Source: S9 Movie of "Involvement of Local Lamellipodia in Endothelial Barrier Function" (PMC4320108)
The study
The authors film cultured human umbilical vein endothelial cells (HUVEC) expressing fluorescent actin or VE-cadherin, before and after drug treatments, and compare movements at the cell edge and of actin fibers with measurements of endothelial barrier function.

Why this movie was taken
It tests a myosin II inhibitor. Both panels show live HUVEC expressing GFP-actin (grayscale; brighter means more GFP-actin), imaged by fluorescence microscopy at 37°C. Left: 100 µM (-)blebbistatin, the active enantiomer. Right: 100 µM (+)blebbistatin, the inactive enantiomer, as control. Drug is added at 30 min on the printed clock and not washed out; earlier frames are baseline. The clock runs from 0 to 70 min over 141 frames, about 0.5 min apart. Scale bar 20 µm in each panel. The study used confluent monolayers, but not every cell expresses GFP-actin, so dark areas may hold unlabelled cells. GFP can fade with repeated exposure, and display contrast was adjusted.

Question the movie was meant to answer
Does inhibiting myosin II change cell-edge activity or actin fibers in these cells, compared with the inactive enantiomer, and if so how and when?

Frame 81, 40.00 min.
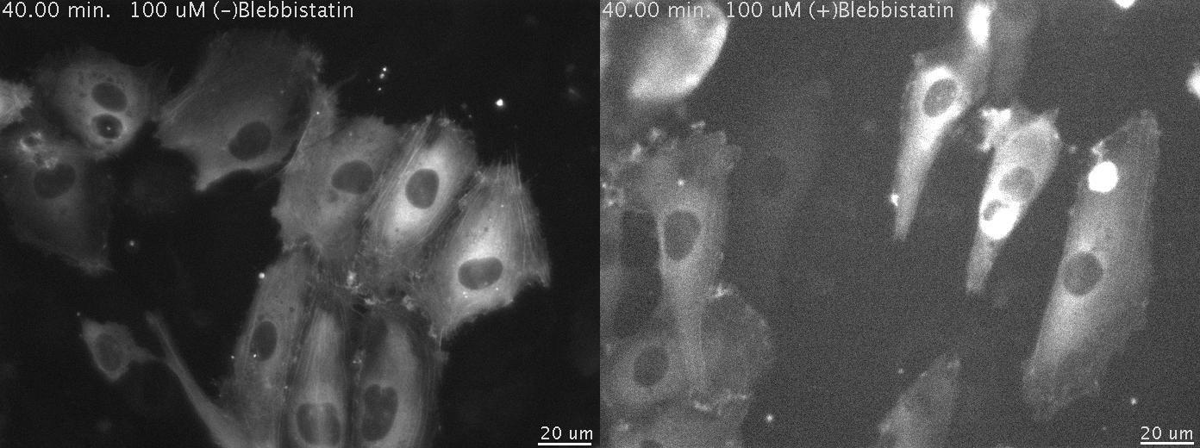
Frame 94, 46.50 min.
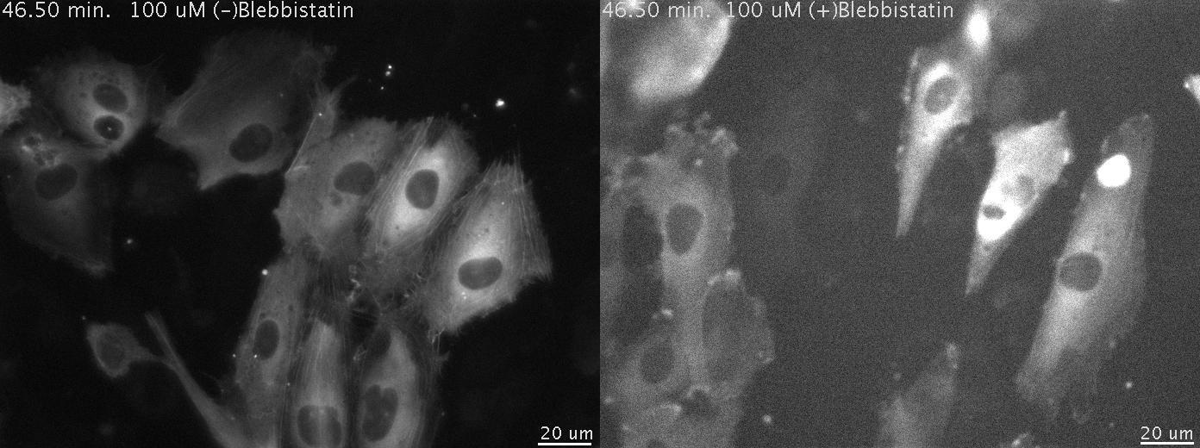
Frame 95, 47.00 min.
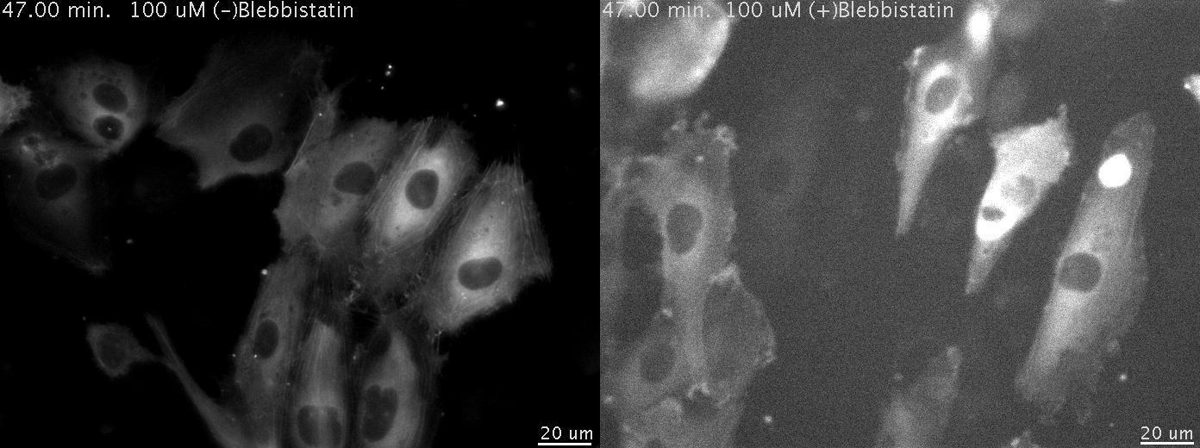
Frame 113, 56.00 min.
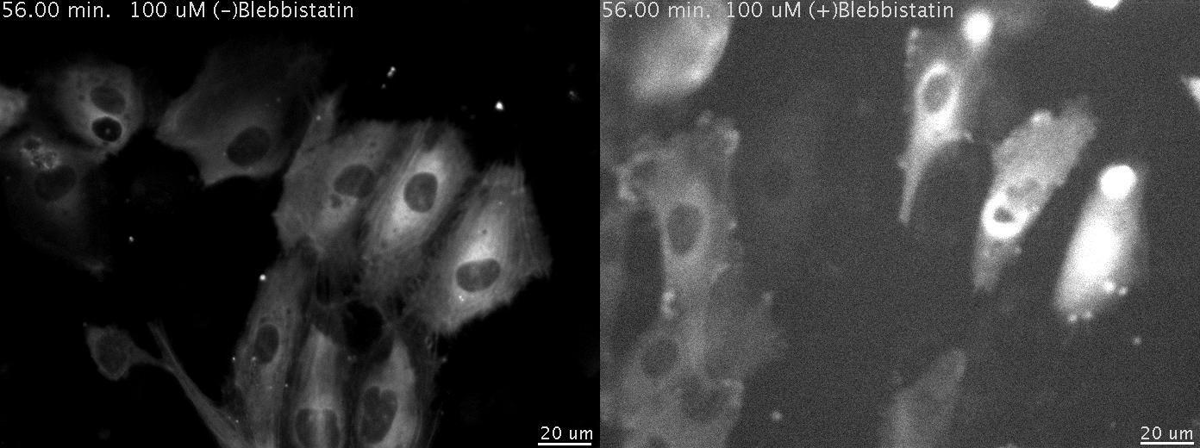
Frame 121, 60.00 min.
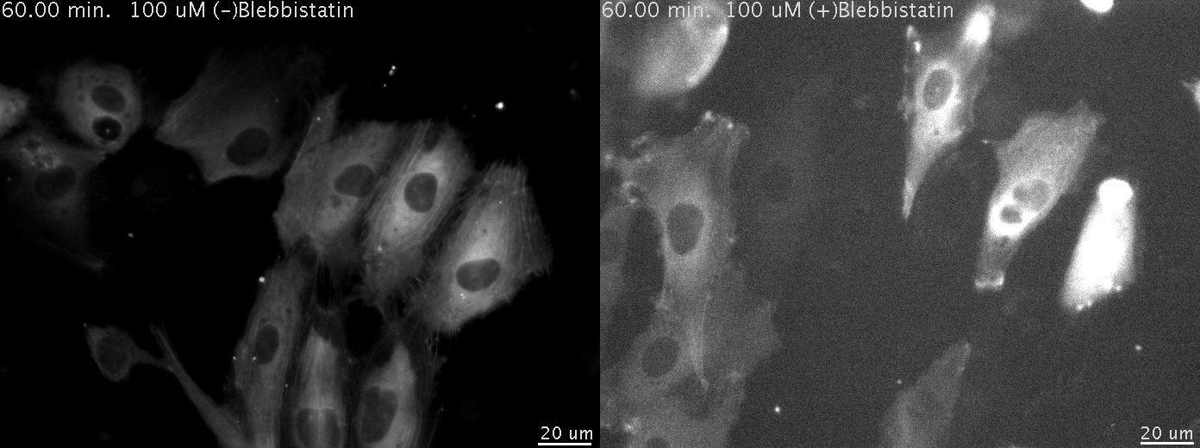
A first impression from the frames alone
Edge protrusion quiets progressively while fibers and edge spikes stay. Seen: within about 5 to 10 min of addition the edges renew less and keep declining to about 50 min, while fine bundles and comb-like spikes remain and cells stay spread. Controls keep ruffling. Known: myosin II inhibition often dissolves stress fibers and can enhance ruffling in fibroblasts. Inference: here protrusion renewal seems more sensitive than the bundles, the opposite order to the usual expectation. Partial inhibition, static crosslinked bundles or phototoxicity are alternatives.

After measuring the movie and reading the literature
Myosin inhibitor quiets cell edges, spares actin fibers
In this film, blood-vessel lining cells given a myosin II blocker slowly lose their rippling edges while fibers in the cells that could be measured stay visible and a gap opens between other cells; the source paper already reports stilled edges, surviving fibers and some cell retraction.

What came out against the claim comes first. Measured from this movie alone, the difference between active and inactive drug is not significant: edge motion after relative to before has median 0.65 in nine active edge groups and 0.84 in six controls (p=0.27), and 0.52 against 0.73 late (p=0.33). The edge measure also missed two effects the paper reports, the S1P burst and the Rac1-inhibitor decrease. Drug specificity therefore rests on the paper's kymographs.

Endothelial cells constantly push out and withdraw small sheets, local lamellipodia. Under active blebbistatin these do quiet. One-minute edge displacement is 1.15 and 1.06 px in the two baseline halves, 0.83 at 32-40 min and 0.71 at 40-47 min; controls run 1.89, 1.76, 1.36, 1.46. All 9 of 9 active groups fall by 40-47 min, but so do 4 of 6 controls, and late on one active group returns to baseline. Some active cells slowed before drug. At one shared junction bright edge actin falls by about half, but at the top free edge it does not. Values at 48-60 min are spoiled by black clipping. An untreated movie shows no decline over an hour, which argues against illumination alone.

Fibers persist in 4 of 4 interpretable boxes, all in the active panel's upper cells or their boundary; a simulated 25% fade would have shown. The measure is not fiber-specific, and fibers in the lower cells could not be scored.

Cells do not all stay spread. Two lower cells draw back and one gap opens from about 47 min, reaching 30% of a fixed box by 70 min. Many late spikes are strands newly exposed across it; that they are retraction fibers or tethers is inference.

The source paper states the main result. Its abstract says lamellipodia were nearly abolished with fibers intact; Fig 5A plots the gradual fall, nine cells per group, with a flat control; S8 and S9 Figs give the other parameters; the Discussion contrasts fiber survival with an earlier fixed-cell report and notes retraction.

The inference that protrusion is more sensitive than bundles is untested: one dose, and visible bundles may have lost tension. The nearest other paper opened, on REF52 fibroblasts, finds that 100 uM removes stress fibers and productive lamellipodia together, and 75 uM dissolves most fibers yet spares lamellipodia, the opposite order. Blebbistatin photoconversion (abstract) may contribute to the gap.

Verdict: the intended and published result of this movie. The small additions are fiber numbers from four boxes and one gap that qualifies "cells stay spread". A dose series with a photostable derivative and traction force would test the ordering.

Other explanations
1) Light toxicity of blebbistatin. For: blue light converts it to a phototoxic product (abstract); authors worry about exposure; (+) motion also falls. Against: Fig 5A (+) is flat, and resistance and venule permeability change too. 0.1 as sole cause; possible contributor to the gap. No drug-without-light arm exists, so not testable here. 2) Fading and display scaling. For: frame 95 clipping lowers motion, noise differs between panels. Against: decline present by 40-47 min, before clipping, with local thresholds. 0.05. 3) Pre-existing slow-down or field difference. For: bright and far-left cells slow at baseline; panel difference not significant. Against: mean nearly flat before drug (1.15 to 1.06), S1 flat, N=9 in paper. 0.1 for the published effect, but this movie alone cannot exclude it. 4) Incomplete inhibition explains fiber survival. For: some REF52 fibers survive 50-75 uM, virtually none 100 uM; drug aggregates above 10 uM in water. Against: productive lamellipodia persist at 75 uM there, whereas here they are lost; no direct test. 0.4 as contributor, not exclusive of the best explanation.

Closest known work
PMC4320108 (opened, the source): same movie and same claim; it words the late change as retraction and I found no fiber measurement. PMC3396643 (opened): 100 uM (-)blebbistatin in REF52 fibroblasts also blocks productive lamellipodia and causes retraction; differs in that stress fibers virtually vanish and many ruffles appear; at 75 uM lamellipodia persist while most fibers dissolve, the opposite order to the reader's inference. PMC4886532 (abstract only): blue-light phototoxicity, aggregation, fluorescence. Ref 70 of the source (fixed endothelial cells, fibers lost) not opened. Left as new: only numbers for fiber contrast (4 boxes) and one gap crossed by strands.

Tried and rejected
Panel comparison by edge group: not significant, so the movie is not used as proof of drug specificity. Global frame difference: dominated by display changes and noise. Edge metric in S5 after S1P and in S10: did not recover the reported effects. Ridge contrast in lower cells and the rounding (+) cell: changed by cytoplasm moving through the box. First run on other movies crashed, rerun in a check. The 48-60 min edge value is not used as a headline.

